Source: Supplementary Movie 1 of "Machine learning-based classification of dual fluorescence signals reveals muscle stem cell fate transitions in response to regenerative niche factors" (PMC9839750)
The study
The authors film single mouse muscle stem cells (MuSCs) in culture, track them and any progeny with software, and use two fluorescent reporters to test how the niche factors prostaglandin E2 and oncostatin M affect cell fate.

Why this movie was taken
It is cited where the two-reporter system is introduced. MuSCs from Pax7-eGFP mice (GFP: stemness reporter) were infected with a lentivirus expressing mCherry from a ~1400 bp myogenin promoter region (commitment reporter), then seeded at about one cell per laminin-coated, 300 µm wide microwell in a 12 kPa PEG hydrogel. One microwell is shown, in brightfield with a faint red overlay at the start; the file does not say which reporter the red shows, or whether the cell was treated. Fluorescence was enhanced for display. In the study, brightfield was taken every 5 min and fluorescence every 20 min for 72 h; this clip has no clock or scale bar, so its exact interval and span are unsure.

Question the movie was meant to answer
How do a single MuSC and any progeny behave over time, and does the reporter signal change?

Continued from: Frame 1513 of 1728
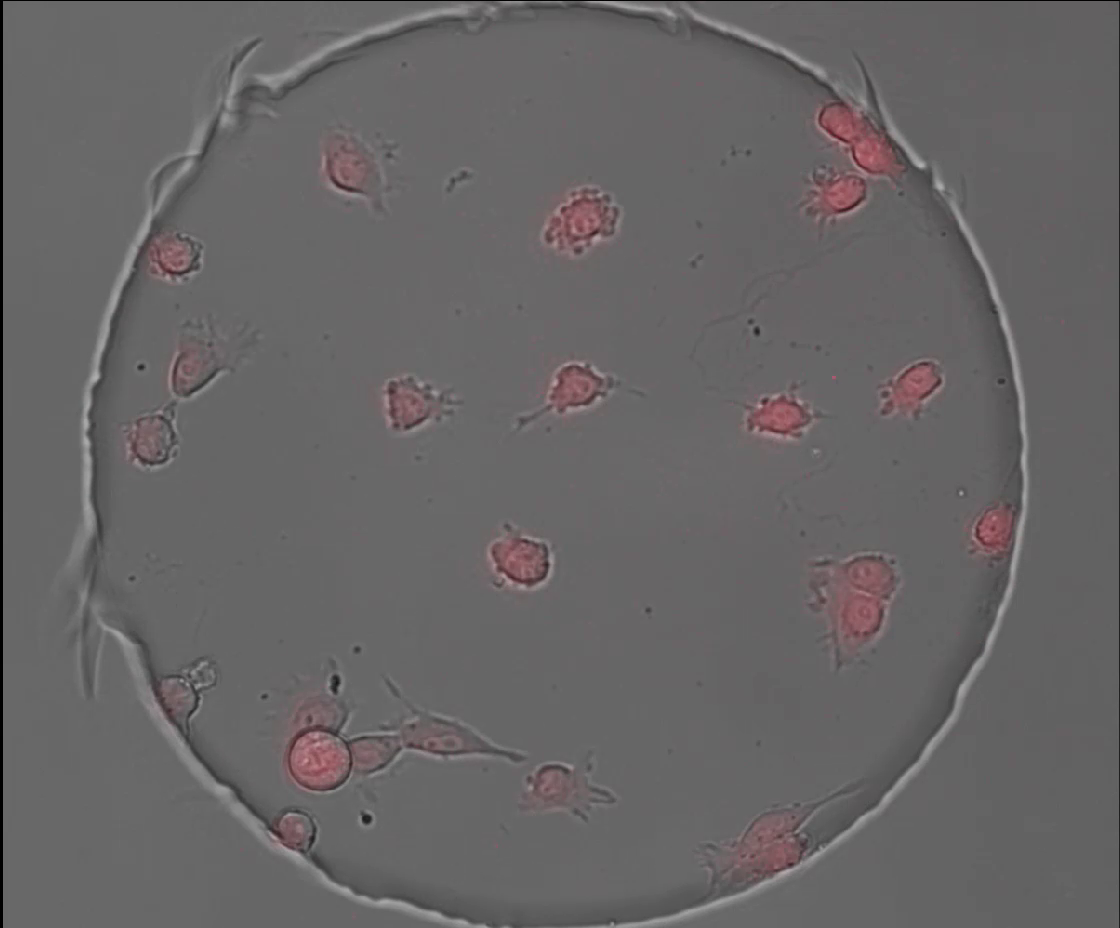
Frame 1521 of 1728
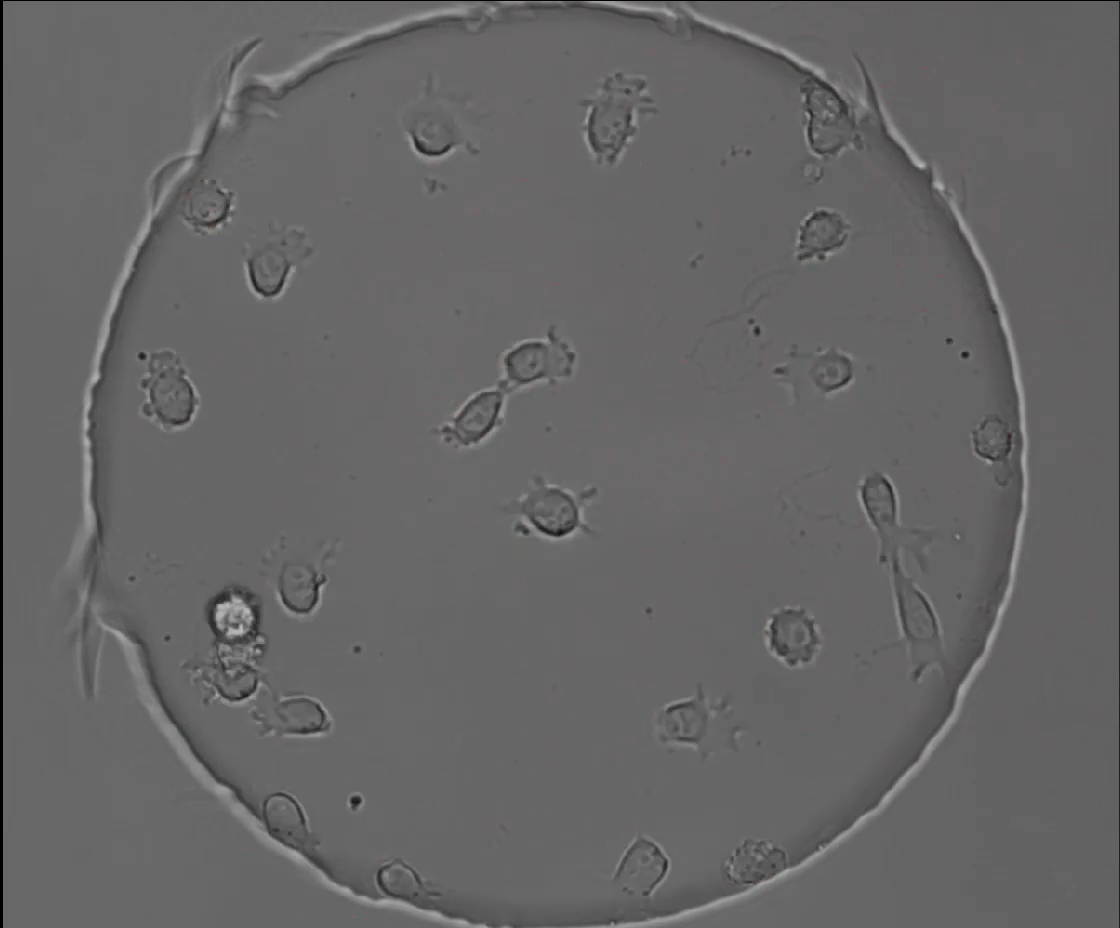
The large sphere in the lower-left cluster has probably divided on top of its neighbours, while the other cells roam on. It lost its even outline by frame 1516, when two bright, refractile lobes lay in its place; now one brilliant, granular body and a foamy one sit on adjoining cells. The straight bar seen inside the sphere at 1510 and the earlier newborn pairs that looked just like this before re-spreading favour mitosis with vigorous blebbing. Death is less likely but not excluded, because no reporter sample falls here to show whether the membranes are intact. The brilliant body shifts with the cell it touches, so it may be dragged along; engulfment is not visible.

Several contacts prove transient. Two central cells met, looked like a dividing dumbbell, then drew apart on a thin link, and the touching pairs near the lower-right wall separated, so they had not fused. About 25–26 bodies remain, with no other clear division. On the 72 h timing this took about 20 min, and some cells moved roughly 30 µm.

Without a reporter sample here, fate cannot be updated.

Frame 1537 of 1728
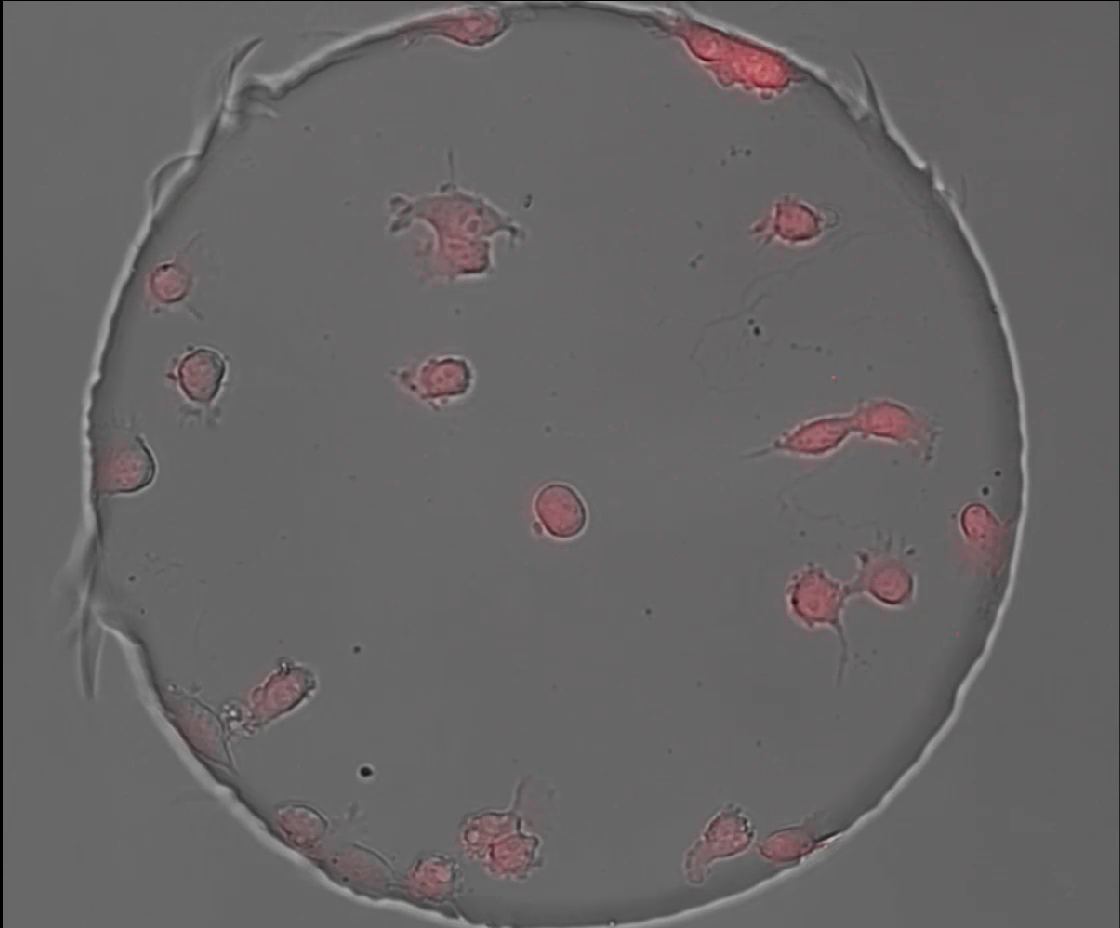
A cell near the middle of the clone has probably entered mitosis, so the clone is still cycling. It crawled in place with ruffles and short projections, then by frame 1532 drew them in and became a smooth sphere, as when a cell lets go of most adhesions and its actomyosin cortex stiffens. It is now slightly oval, perhaps starting to elongate, but no furrow is visible. On the 72 h timing it has been round for at least 12 min.

The brilliant body at lower left vanished by frame 1524. Round and foamy-edged cells lay there at 1525, and cells at that site carried signal when next sampled. Re-spreading of newborn daughters fits better than death, though foamy fragments still cling to neighbours and the crowd hides exact identities.

Central neighbours exchanged partners, one cell leaving while two overlapped broadly. Two linked pairs on the right formed by migration, not division. Fusion is not evident.

All of the roughly 25 cells carry signal. Overlap may add to the brightness at the upper-right wall, though one cell there was already bright. Fate remains unresolved.

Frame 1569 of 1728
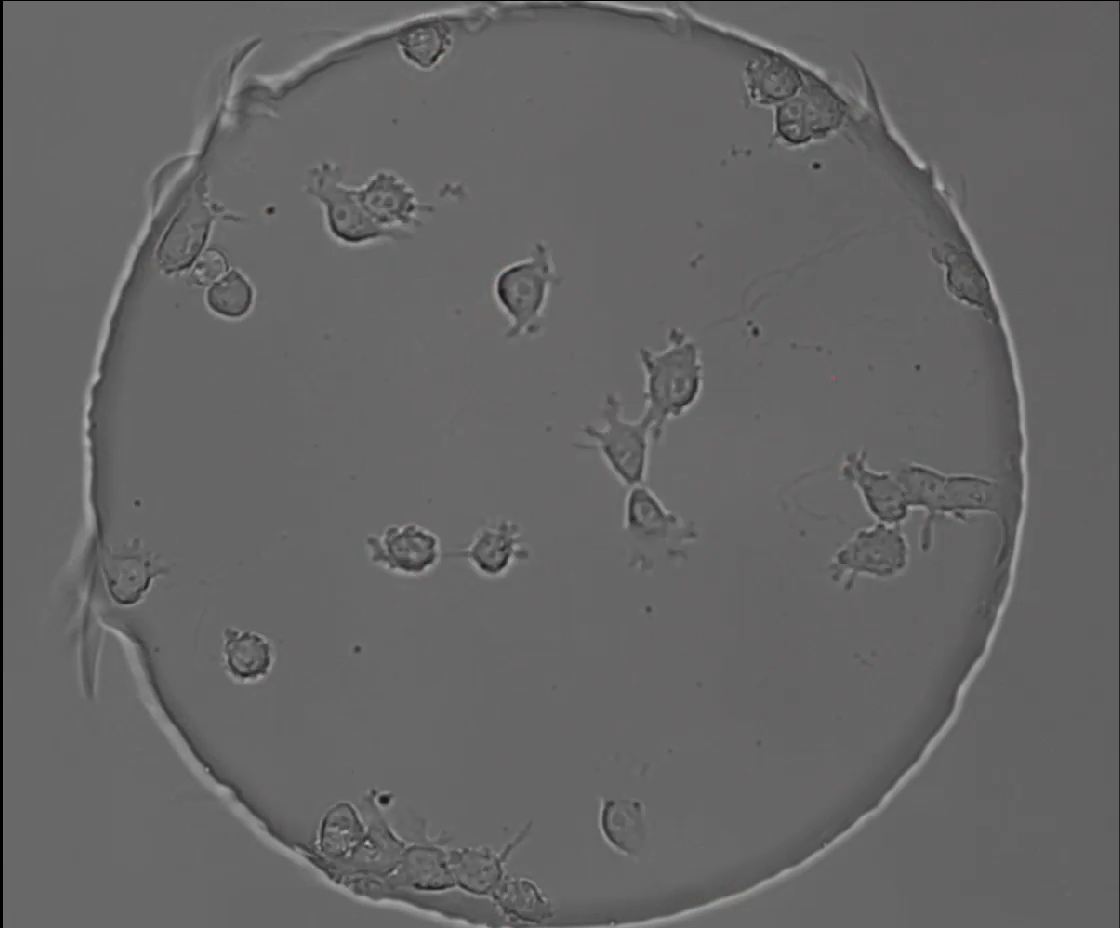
The central cell completed mitosis, confirming my earlier reading. Its smooth sphere had become a small two-lobed body by frame 1542, and its daughters separated and pushed out projections by 1553. If the clip spans 72 h, cleavage began within about 12 min of frame 1537 and the pair had re-gripped the laminin by about 40 min.

Another cell near the left wall rounded into a smooth sphere by 1564. A smaller round body now touches a round cell there, so it may just have divided, though the unequal sizes leave a neighbour or shed body possible. The clone numbers roughly 26–28, with overlaps limiting the count.

Migration keeps rearranging contacts. Two mid-well cells met by 1564 and now draw apart on a thin link, so this is not cytokinesis, and three others have joined end to end. Boundaries persist, so fusion is not evident.

At the last reporter sample, frame 1553, all cells glowed and the upper-right wall signal remained strongest even in a compact body; overlap there still cannot be excluded. Fate remains unresolved.

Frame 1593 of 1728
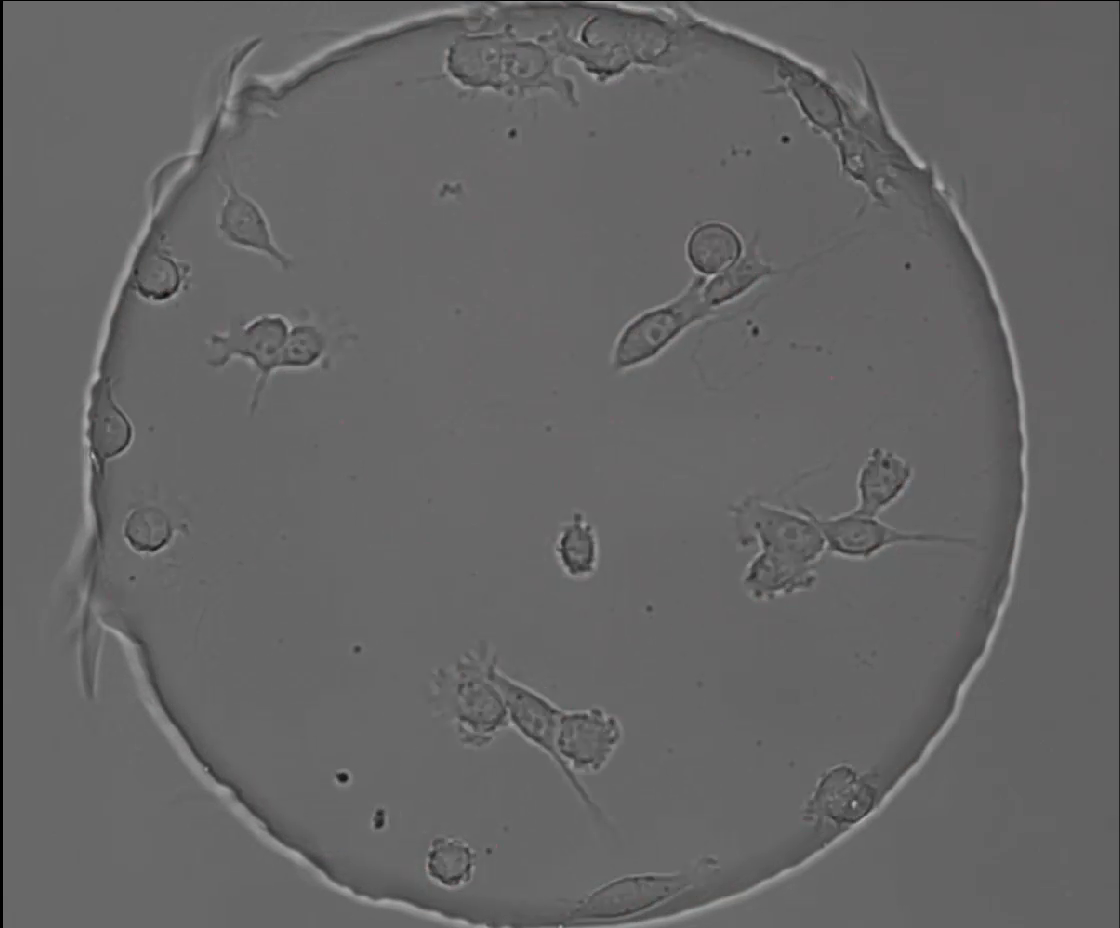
The clone is still cycling: a cell at the end of a mid-well chain ruffled until frame 1589, then by 1593 became a smooth sphere about 18 µm across. That probably marks mitotic entry, though no furrow or daughters are visible. Near the left wall, the round pair re-spread and separated as two similar-sized, signal-bearing cells, making a recent division more likely than a shed body.

Migration has largely emptied the lower-left wall, while more cells crowd the top wall. The end-to-end chain changes members and keeps its boundaries, so it reflects contact, not fusion. About 26 cells remain.

A foamy mass rode on a lower cell through 1589, with bright signal at 1585, but ruffled living cells occupy that site now. This suggests reversible blebbing rather than certain death, though an overlying fragment could have detached.

At 1585 the brightest upper-wall cell was spread out and had probably moved along the wall, which favours higher reporter content over thickness or local illumination. Fate remains unresolved.

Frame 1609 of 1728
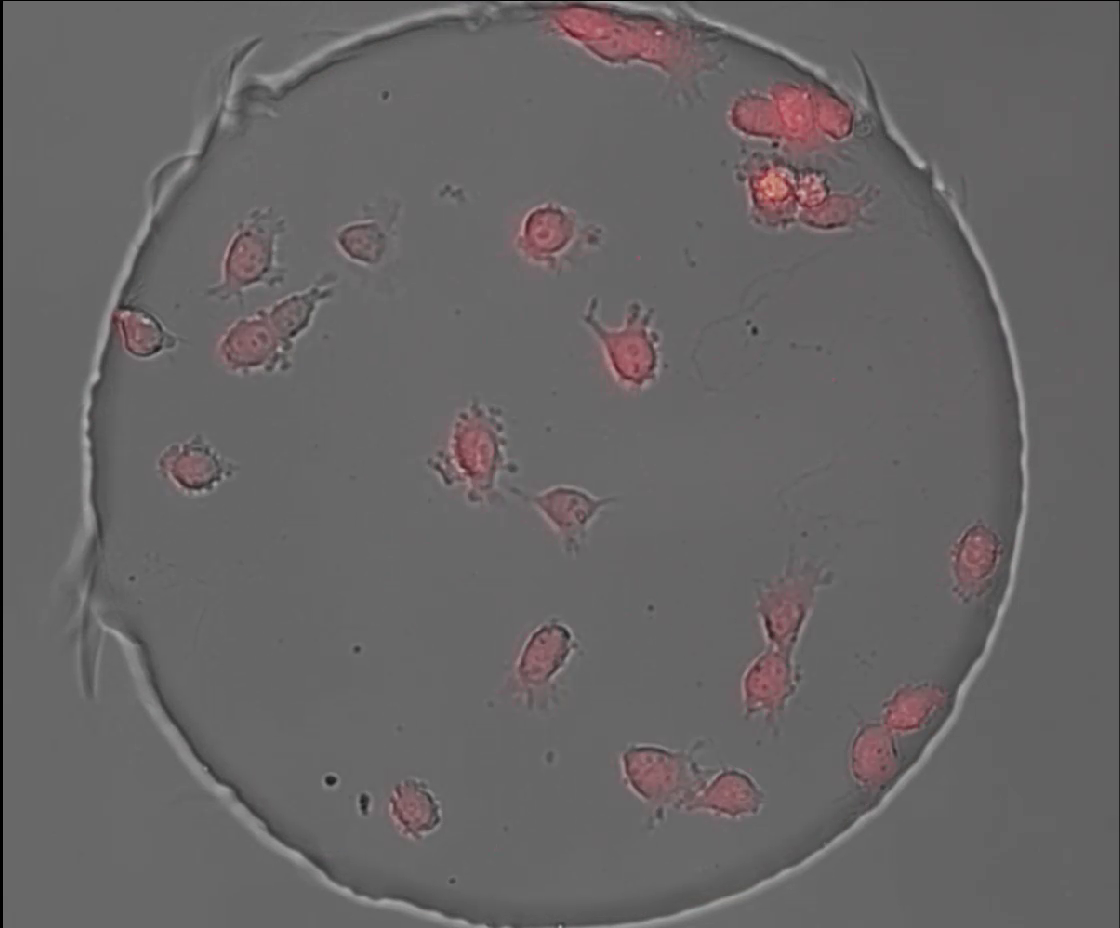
The rounded cell in the upper-right group has probably divided, confirming the mitotic entry I suggested. It was still a smooth sphere at frame 1596, but by 1601 two smaller, smooth, signal-bearing bodies sat among its two spread neighbours. On the 72 h timing, cleavage came within about 20 min of frame 1593.

Those probable daughters have not re-spread cleanly. By 1606–1609 two granular, refractile bodies lie on or against the same neighbours, one with intense signal. Vigorous blebbing after mitosis, while wedged in a crowd, is plausible because earlier refractile newborn pairs re-spread, but death soon after division remains possible. The brightest body also shows a trace of a second displayed signal, seen in no other cell here. In such a compact, granular body this may be autofluorescence or scattered light, and overlap and rounding could explain the rest, so it need not mean reporter induction. A similar foamy body at the left wall, seen at 1601–1604, was gone by 1606, where a spread cell now sits.

Elsewhere the chains broke into singles and pairs, so those contacts were not fusion. Roughly 26–28 bodies remain, all glowing, dimmest at upper left; fate is unresolved.

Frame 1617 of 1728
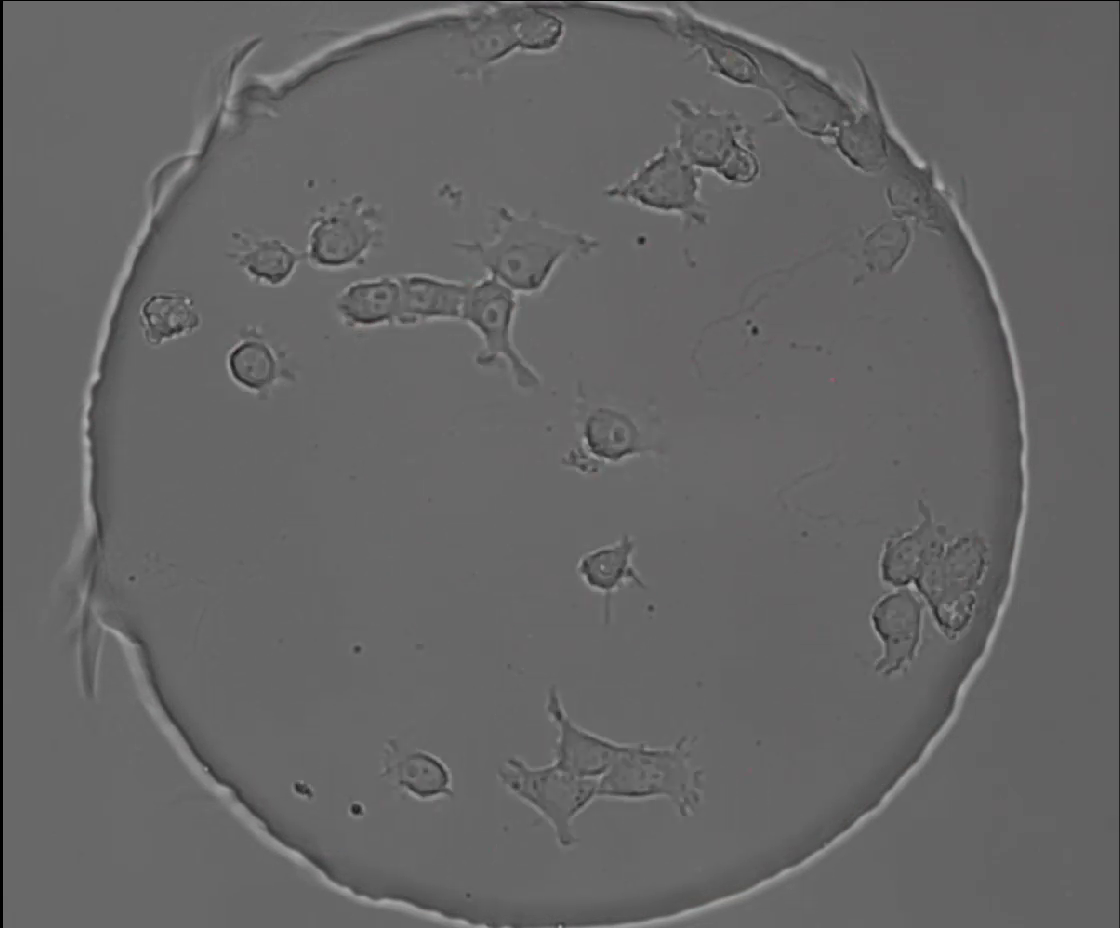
The clone spent this interval rearranging its contacts rather than visibly dividing, with about 26 cells remaining. Two upper mid-well cells met by frame 1614, then joined two others to make a four-cell chain by 1617. Near the bottom, a pair that had bunched into one ruffled mass has flattened with what is probably an incoming neighbour into a three-cell patch. Boundaries persist in both groups, consistent with adhesion, perhaps through cadherins, rather than fusion. The overlapping central pair appears to have parted.

In the upper-right group, a granular body stayed against a ruffled cell through 1614, and a small two-lobed refractile body is there now. It is much smaller than a spread cell, and the crowd hides the fate of the two probable daughters. If it is the same material, it has stayed rounded for about 40 min, less than the hour or more that an earlier newborn pair took at the bottom wall, so slow re-spreading is as plausible as death or shedding.

At the left wall, a smooth cell present at 1614 has apparently pulled away and become foamy, so rapid blebbing continues. There is no new reporter sample; fate remains unresolved.

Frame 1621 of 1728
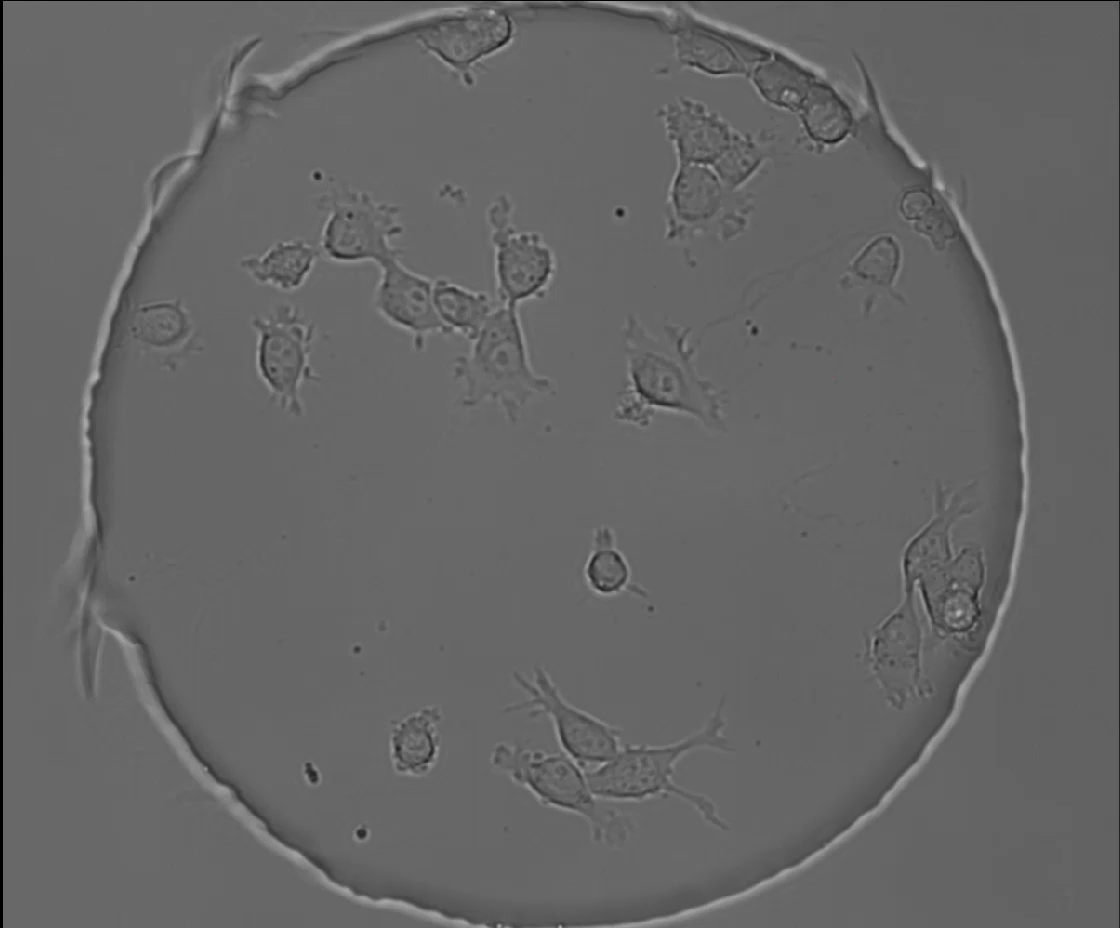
Rapid, reversible changes in adhesion dominate this interval. The foamy left-wall cell has re-spread with a fringe of protrusions, so its blebbing was a recoverable cortical state and not death. In the upper-right group, the small two-lobed body has been replaced by a small, spreading cell beside the same two neighbours. This favours late re-spreading of a probable daughter, although the crowd hides its exact origin.

The bottom patch has resolved into three cells with long processes, showing that they had not fused. The mid-well chain has gained a fifth member, while one end cell has contracted into a ruffled body and the cell below it has spread widely, so neighbours adjust their grip independently. A central cell moved roughly 20 µm with its foamy cluster, probably still attached to it.

A lone lower-centre cell has become smooth and round on thin retraction fibres. At only about 12 µm, it may be loosening its adhesion or entering mitosis. A granular body persists in the right-hand cluster. No new division is clear, and no reporter signal is available here to update fate.

